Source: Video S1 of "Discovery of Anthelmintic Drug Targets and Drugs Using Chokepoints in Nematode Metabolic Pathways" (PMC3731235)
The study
The authors compare the predicted proteins of 10 nematode species to pick out metabolic enzymes that might be drug targets, choose existing drug-like compounds expected to act on them, and test these on C. elegans and on parasitic nematodes, scoring how the worms move.

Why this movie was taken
It is the C. elegans control for the movies of compound-treated worms. In the screen, about 20 L1 larvae per well were put in 50 µl nematode growth medium with 1% E. coli; control wells received only the solvent DMSO. Motility was measured by camera at 48 h, when larvae reach about L4, and movement and shape were checked by eye at 72 h. The caption says only "control", so DMSO treatment and the age of these worms are presumed. Strain not stated. Single panel, apparently plain transmitted light through a microscope, with no fluorescent marker described. No clock or scale bar; frame interval and playback speed not given.

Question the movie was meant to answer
How do C. elegans move and look in the assay without a test compound, as a baseline for comparison?

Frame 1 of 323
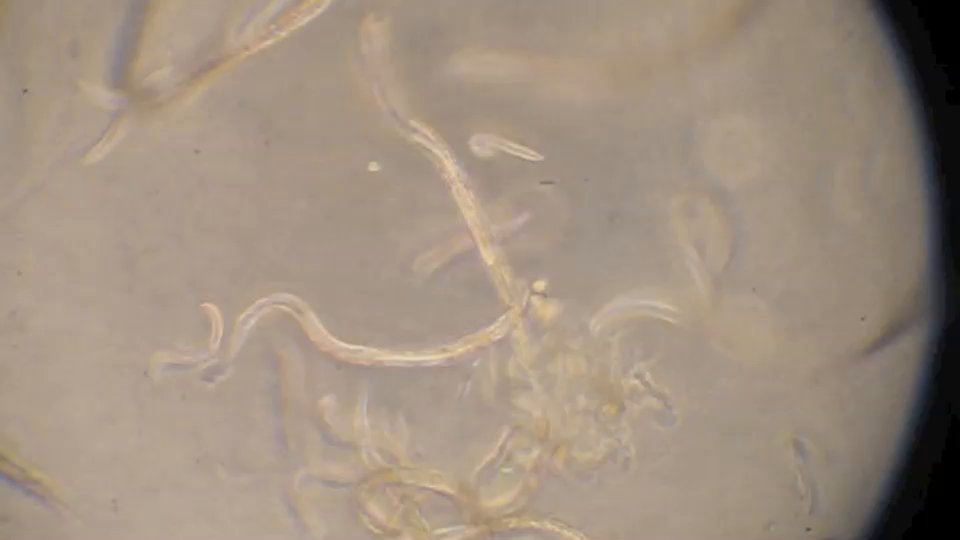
These C. elegans live in liquid, where they swim by bending: body-wall muscles in four longitudinal strips contract alternately on the dorsal and ventral sides, driven by cholinergic motor neurons that excite one side while GABAergic neurons relax the other. The pressurised body and elastic cuticle turn each contraction into a bend. The pharynx pumps in E. coli, and the intestine absorbs and stores nutrients, so metabolism fuels both swimming and growth. The study asks whether blocking metabolic enzymes weakens these functions; this movie supplies the untreated baseline, presumably in DMSO.

The worms now look well formed and probably well fed. One long worm holds a smooth S-shaped curve, and another long body touching it near a clump is gently bent; both are filled with granular material that fits gut and its stores. Bodies blurred at other depths show the animals spread through the liquid. Much shorter, thin worms lie among the large ones. They could be newly hatched progeny, which would make the large worms adults, or slow-growing larvae from the starting batch; no eggs or vulva can be resolved to decide. The pale clump near the tangled worms is probably bacteria and debris. Curved posture suggests active muscle, but one frame cannot show movement.

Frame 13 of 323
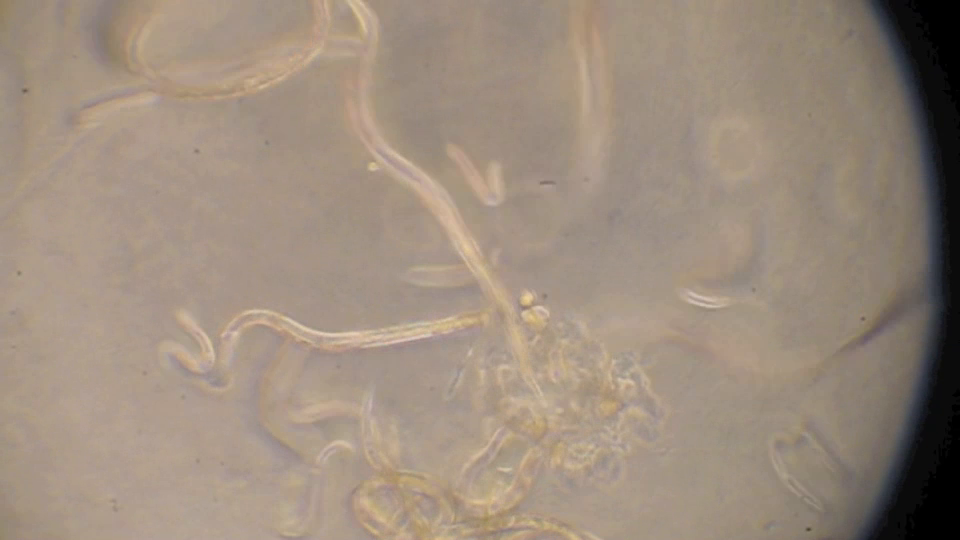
The worms' locomotor circuits are active, in small animals as well as large ones. The short worm beside the long body goes from a hook at one end, through a shape with two opposite bends, to a tight V folded near mid-body. That fits alternating dorsal and ventral muscle contraction passing along the body, though some of the change may come from the worm tilting out of focus. Its vigour argues that small size here does not mean sickness, without telling us whether it is progeny.

The large worms differ in pace. One at the edge of the group opens from a sharp fold into a broad loop, and another away from the clump swings through several postures, while the two long worms meeting at the clump reshape slowly: one flattens its deep mid-body curve, and the other keeps its gentle bends. Contact may hinder them, or they may be slowing on food; in other work, dopamine released on touching bacteria slows C. elegans. No feeding can be resolved here.

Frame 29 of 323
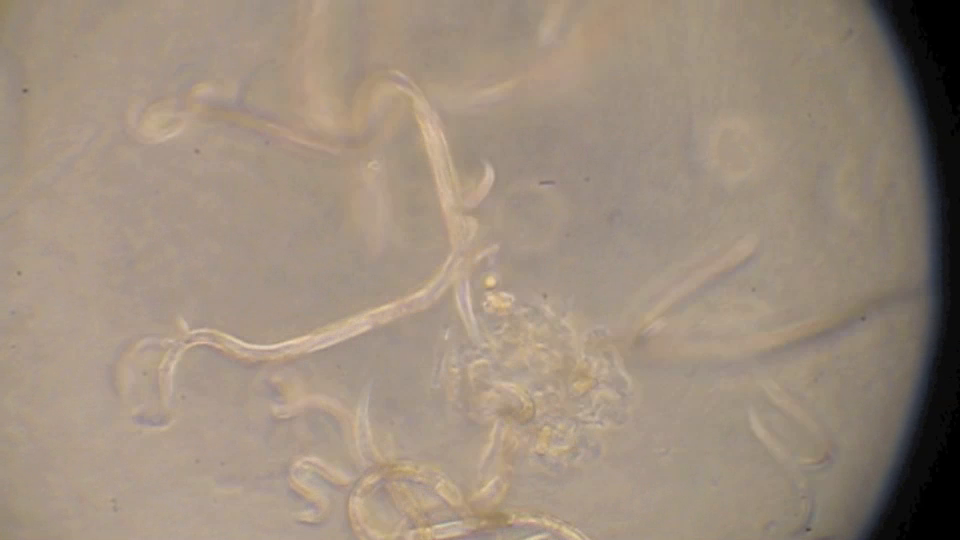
The two long worms that looked slow at the clump are now moving strongly, so neither food nor contact has kept them still. The upper one draws its tapered end, probably the tail, back until only the tip rests beside the clump, and deepens a bend at its far end; because the tip stays there, these bends have not carried it away. The second worm turns the end nearest the clump upward to meet it, while its other end keeps the same hooked bend. The refolding seen just beyond that end belongs to a separate short worm lying against it.

The clump also shifts toward the upper worm's path while a nearby speck stays put, so the worms' muscles probably generate enough force to drag it, or to stir the liquid around it.

The short worm beside the long body opens its V into an S, then hooks, consistent with continued alternating muscle contraction. The coiled worm below the clump barely changes; whether it is entangled, feeding or resting cannot be told.

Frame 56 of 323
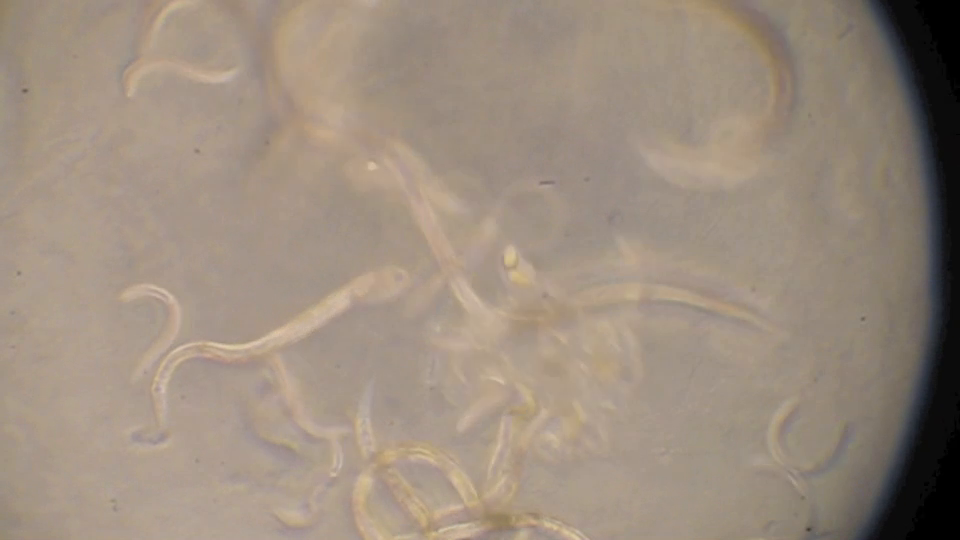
The second long worm is using its body in halves: its front, probably the blunt end near the clump, hooks back, swings upright beside its neighbour and straightens away, while its rear keeps the same bend and its tip hardly moves. The rear may be stuck or held against the well. A separate short worm beside that rear hooks and reopens repeatedly.

The upper worm arches and reopens its far end but stays attached to or against the clump, so its bending is not carrying it away. A third large worm flexes repeatedly beside the clump, alternately arching and straightening, as expected of rhythmic swimming, although its rate cannot be given without a frame interval. The clump finally blurs while the coiled worm stays sharp, so it has probably been pushed or tilted in depth by the beating bodies.

Short worms keep rebending. The coiled worm still barely changes, so even the control contains a range of activity.

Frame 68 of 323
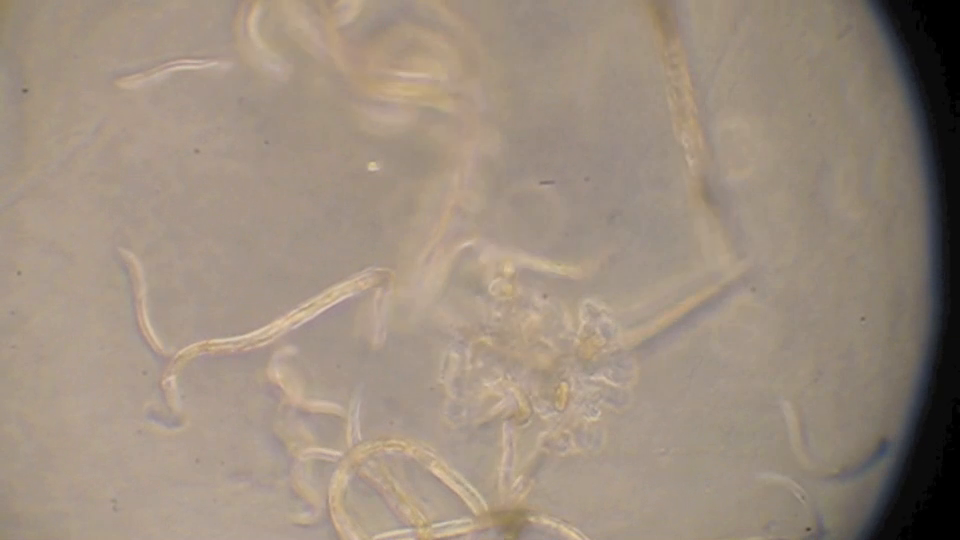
The upper long worm probably frees itself from the clump as a bend wave reorganises its whole body. Its far half folds into tight loops, then its near end swings to the opposite side and hangs clear of the clump, although blur leaves the last contact uncertain. That end was therefore probably lightly stuck, not anchored. A large worm farther out uncurls from a hook to an almost straight body, as when muscles on one side relax while the other side contracts between swimming bends.

The second long worm still works its front end alone, folding it back sharply while its middle and rear stay nearly fixed, which fits a physical hold better than paralysis.

A slender worm rises out of the clump, arches over its small knob and blurs away, so the clump holds active animals, perhaps feeding on trapped bacteria. The clump regains focus almost at once, so its earlier blur was a brief displacement or a focus change. The coiled worm only widens its loop slightly.

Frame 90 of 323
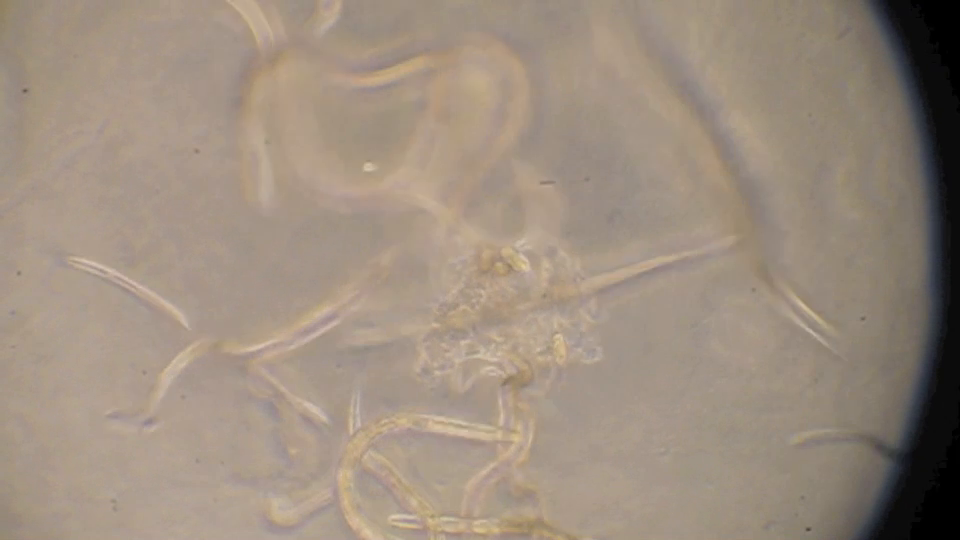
The control worms keep swimming strongly, and their combined movement is now pulling on the clump. The upper long worms rework tight folds into broad loops, one reaching back to the clump's edge. The second long worm straightens its front toward the clump, arches it over, then lifts it out of focus; its rear shifts and its bend opens, so the hold I suspected is loose. The large worm beyond the clump arches, straightens and arches again, as expected of alternating dorsal and ventral contraction.

The clump moves toward the upper worms while fixed specks stay put, which supports dragging or stirring. Meanwhile the coiled worm finally opens its loop, stretching one arm to the strand below the clump; it may be moving actively or being pulled.

Small oval bodies on the clump are about egg-sized relative to the worms. If they are eggs, the short worms, still rebending briskly, are more likely progeny, but no embryo is resolved.

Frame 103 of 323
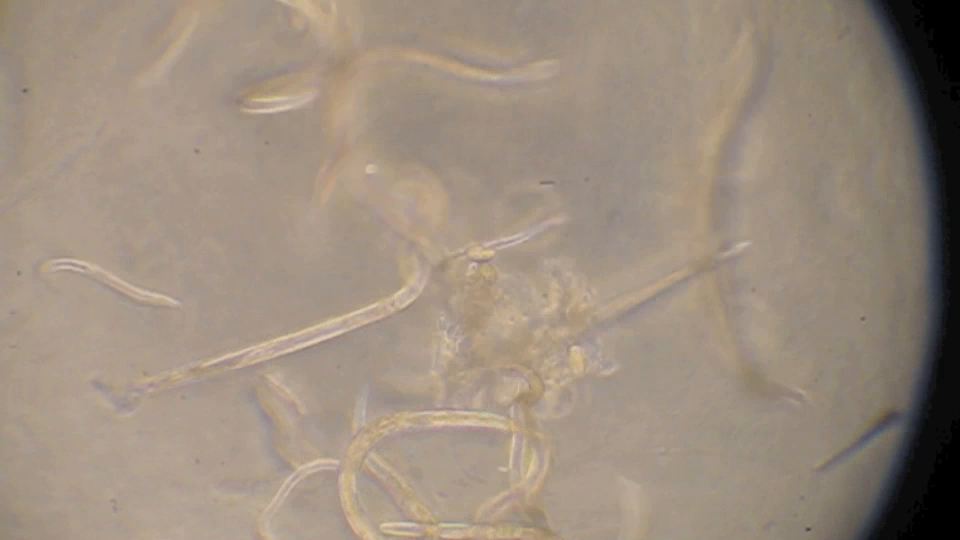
The freest large worm, beyond the clump, now shows the full swimming alternation: it bends toward the clump, flips into a deep curve the opposite way, straightens, and bends toward the clump again. Its dorsal and ventral muscles have probably each taken a turn, completing one cycle in roughly 11 frames. If the movie plays in real time at 25–30 frames per second, that is about 2.3–2.7 full cycles, or 4.5–5.5 side-to-side thrashes, per second; in other work a healthy wild-type worm exceeds 4 thrashes per second (PMC2729753). The playback speed is unknown, so this shows only that the pace could be normal.

The second long worm hooks its front upward and keeps it bent while its rear straightens. The rear tip stays near one spot, so that part can bend but may still be tethered. The upper worms refold and swing back against its front. The short worm by its tail arches, straightens and bends again.

The ovals at opposite edges of the clump shift in opposite directions, so the clump is probably turning or deforming under the worms' movements. The coiled worm barely changes, and a straight worm emerging from the clump bends little within the plane of view, perhaps held there.

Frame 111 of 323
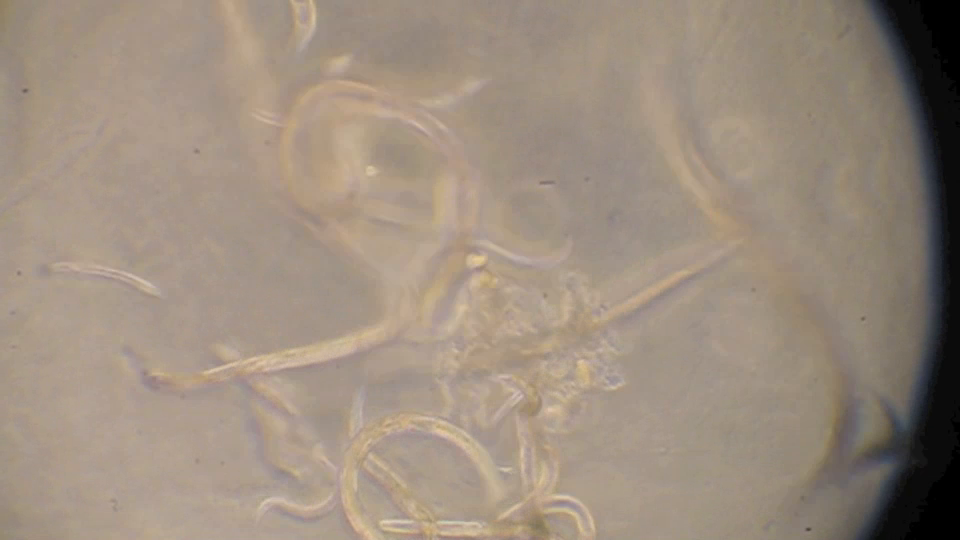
The coiled worm now shows bending of its own. Its upper arm, which had reached flat to the strand below the clump, pulls away and curls inward, so the loop tightens around a freed end. Pulling by the strand would stretch the arm, so its own muscles probably made this bend; this worm was quiet, not paralysed.

The second long worm hooks its front sharply back, holds the hook for about three frames, then swings it open toward the clump. Its rear also flexes and shifts, so any tether there is loose. Above it, an end rolls into a tight curl and reopens as part of a broad loop. The freest worm deepens its bend, then reverses its lower half within about three frames, as expected when contraction passes to the opposite muscles.

Small worms keep pace: the one by the tail turns its arch into a trough, and the slender one at the clump arches, then sags the opposite way. The straight worm in the clump keeps its outline, but its tip drifts in and out of focus, so it may be moving in depth and is not clearly stiff.

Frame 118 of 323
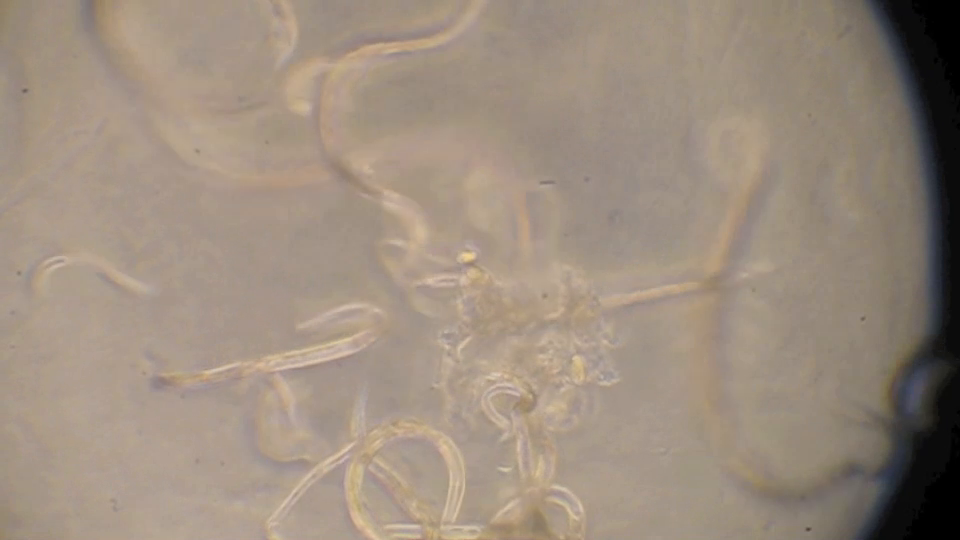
The freest worm reverses its whole-body bend again: it deepens an arc opening toward the clump, straightens, then curves the opposite way, in about five frames. That half-cycle fits my earlier estimate of roughly 11 frames per swimming cycle, but the worm had held its previous bend toward the clump for several frames first, so brisk reversals need not mean an even pace.

The upper worms separate as their overlapping loops unwind. One stretches into an S whose end reaches the clump, while another sweeps away in a broad arc. Two opposite bends along one body show different muscle regions contracting on opposite sides at once.

The second long worm folds its front into a hairpin while its rear tip again stays put, so strong bending produces little travel. The coiled worm slowly narrows its loop. The straight worm in the clump pivots without bending much as the freest worm crosses it; it may be pushed, though their depths differ. Slender worms beside it flip and curl, so the clump does not immobilise everything it holds.

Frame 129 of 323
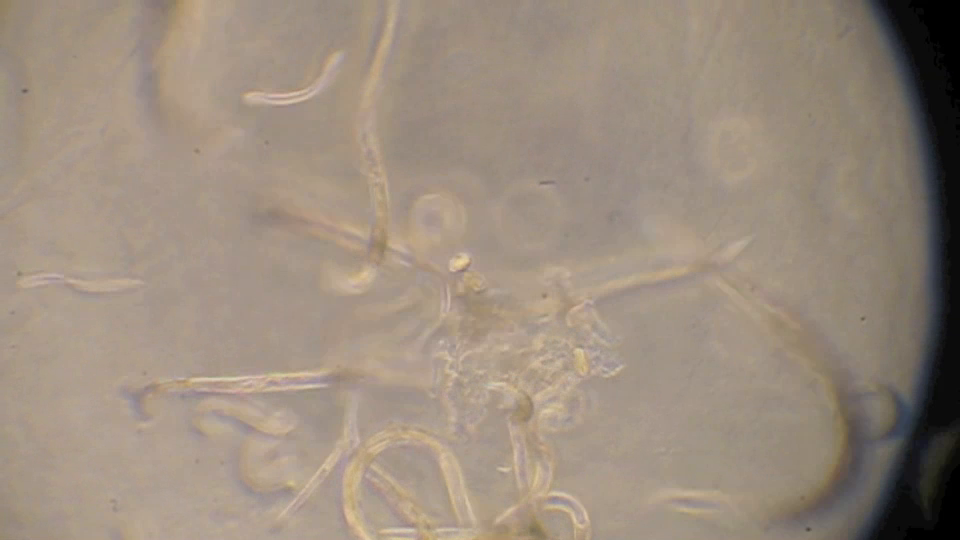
The freest worm keeps alternating but does not hold a fixed rhythm. It starts curved away from the clump, stays almost straight for several frames, then bends into an arc opening toward the clump. This reversal takes about 11 frames, twice as long as the last. Its motor circuit may have paused, or the worm may have rolled or met resistance.

The second long worm unfolds its front hairpin toward the clump, after which a small hook appears at its rear tip; this may be the tail bending or a short worm lying against it. The tip still gains little ground. The upper worm's S straightens while its free end swings across and hooks the other way, as if the bend ran out along the body.

The straight worm in the clump arches and then flattens, with its pointed tip kinking, so it is probably active and not held rigid. Small worms keep bending; the coiled worm hardly changes.

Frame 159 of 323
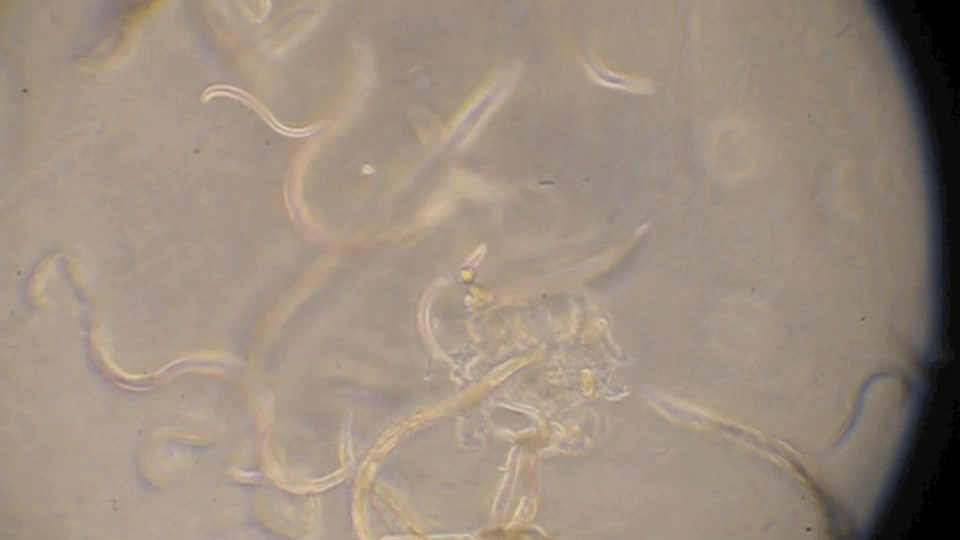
The second long worm now bends along its whole length. It folds into a hairpin, then opens into a chain of opposite curves, and its rear tip leaves the spot it had kept throughout. The tether I suspected has probably given way, although a short worm overlapping the tip leaves some doubt. Its rear muscles were evidently able to work all along.

The upper worm shows a bend growing from its free end. It hangs almost straight, hooks at the tip, coils that end, then opens into a deep curve farther up the body. Its opposite end comes into view drawn out to a fine point, as expected of a tail, and in forward swimming bends run from head to tail, so the free end is probably the head.

The coiled worm uncoils into a broad arc and pushes a tapered end into the clump, perhaps to feed, though no pumping can be resolved. The formerly straight worm in the clump now holds a clear arch and draws inward, supporting the view that it is active. Small worms still alternate bends briskly.

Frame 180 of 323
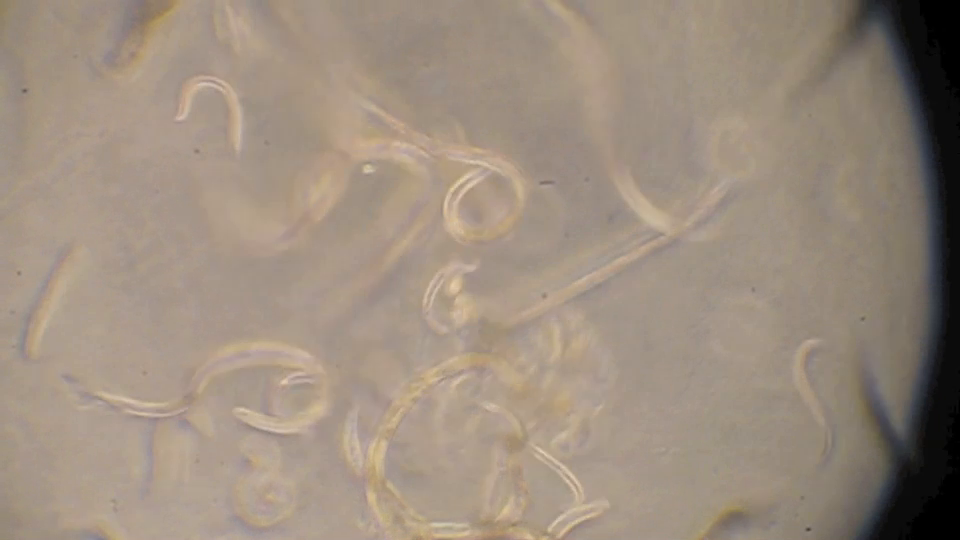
The upper worm reaches its presumed head to the clump, then rolls that end into a tight ring. Its end hooks at the clump's edge first, and the curl tightens over about 14 frames while the body behind stays gently curved. Muscles on one side probably stay contracted longer there than in an ordinary swimming bend, perhaps because the end touched the clump.

The second long worm curls its front, extends almost straight to the clump, then folds back into a deep hook. Its exposed rear ends in a fine point, supporting tail identity, and a separate short worm now lies straight beside it.

The formerly straight worm bends into a shallow S, then straightens farther out of the clump, so it is active and perhaps leaving. Beyond the clump, an oval body opens into an S-shaped short worm, a warning that some "egg-like" ovals may be curled larvae. The coiled worm closes its loop again.

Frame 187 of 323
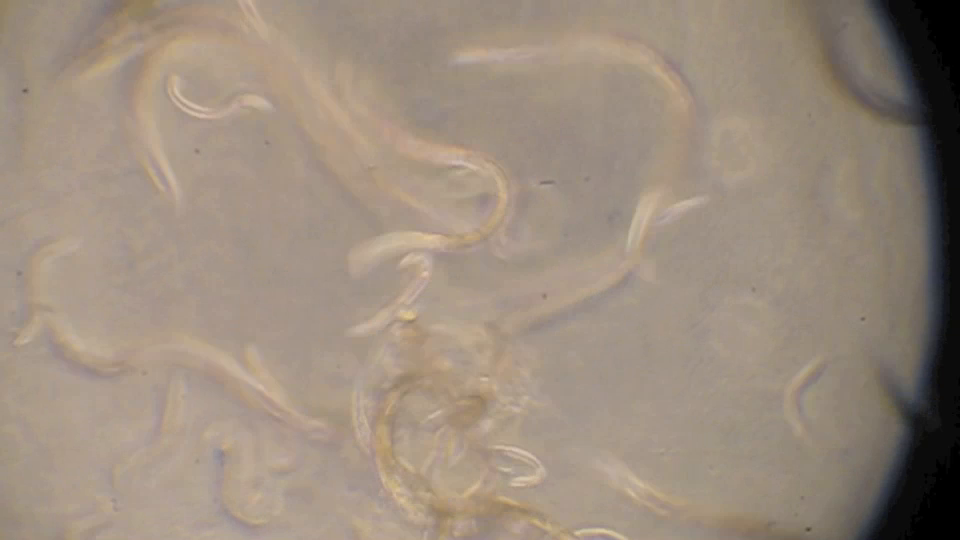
The upper worm releases the prolonged curl at its presumed head. Its tight ring loosens, then opens within about three frames into a broad hook, with the tip swung back toward the second long worm. The muscles that had stayed shortened evidently could relax, so the curl was probably a posture or contact response rather than a locked contraction.

The second long worm opens its front hook into an arch, then stretches to the clump's edge in a shallow wave, as expected when contraction shifts along the body. The large worm beyond the clump reverses its bend in about four frames, a fast half-cycle that again suggests a variable swimming pace.

The clump moves over the coiled worm while nearby specks stay put, and that worm's loop narrows. Because this begins before the second worm arrives, other swimmers probably move the clump; whether the coiled worm contracts or is squeezed is unclear. Short worms rebend too: one turns its arch into a trough.

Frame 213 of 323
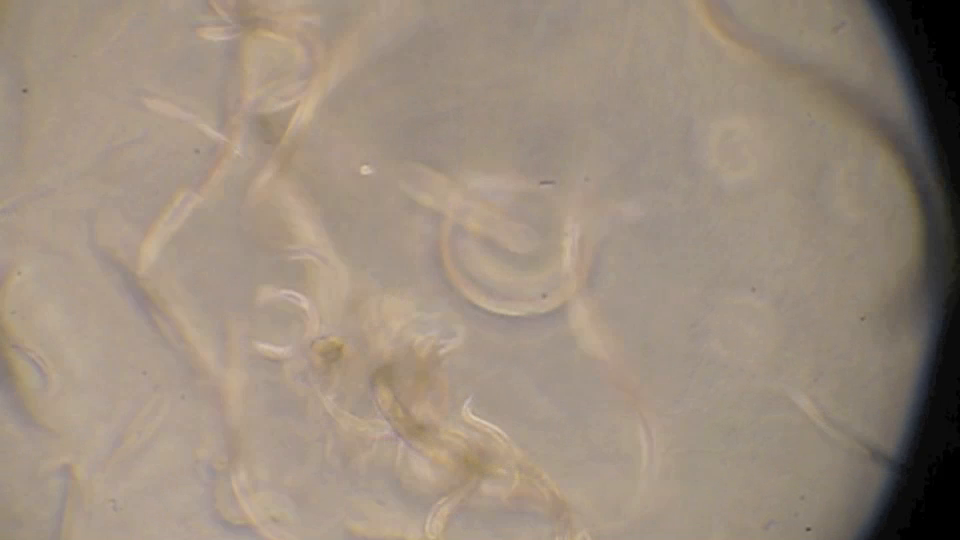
The upper worm makes a sustained contact with the clump using its presumed head. That end drops onto the clump, turns and lies along its surface for roughly 10 frames while the body behind holds a shallow S, then is gone from the clump by the end. This looks more like probing or browsing on trapped bacteria than ordinary swimming, though no pharyngeal pumping can be resolved.

The second long worm coils its front into a ring, then opens it and extends into a nearly straight line within about 9 frames, another strong but reversible contraction. Beyond the clump, two large worms cross; one goes from almost straight to a deep U in about 9 frames, consistent with one-sided muscle contraction.

A slender worm at the clump's edge opens from a closed loop into an S along the strand, so closed loops here need not mean poor health. The coiled worm's loop nearly closes as the clump compacts around it; contraction and squeezing remain indistinguishable.

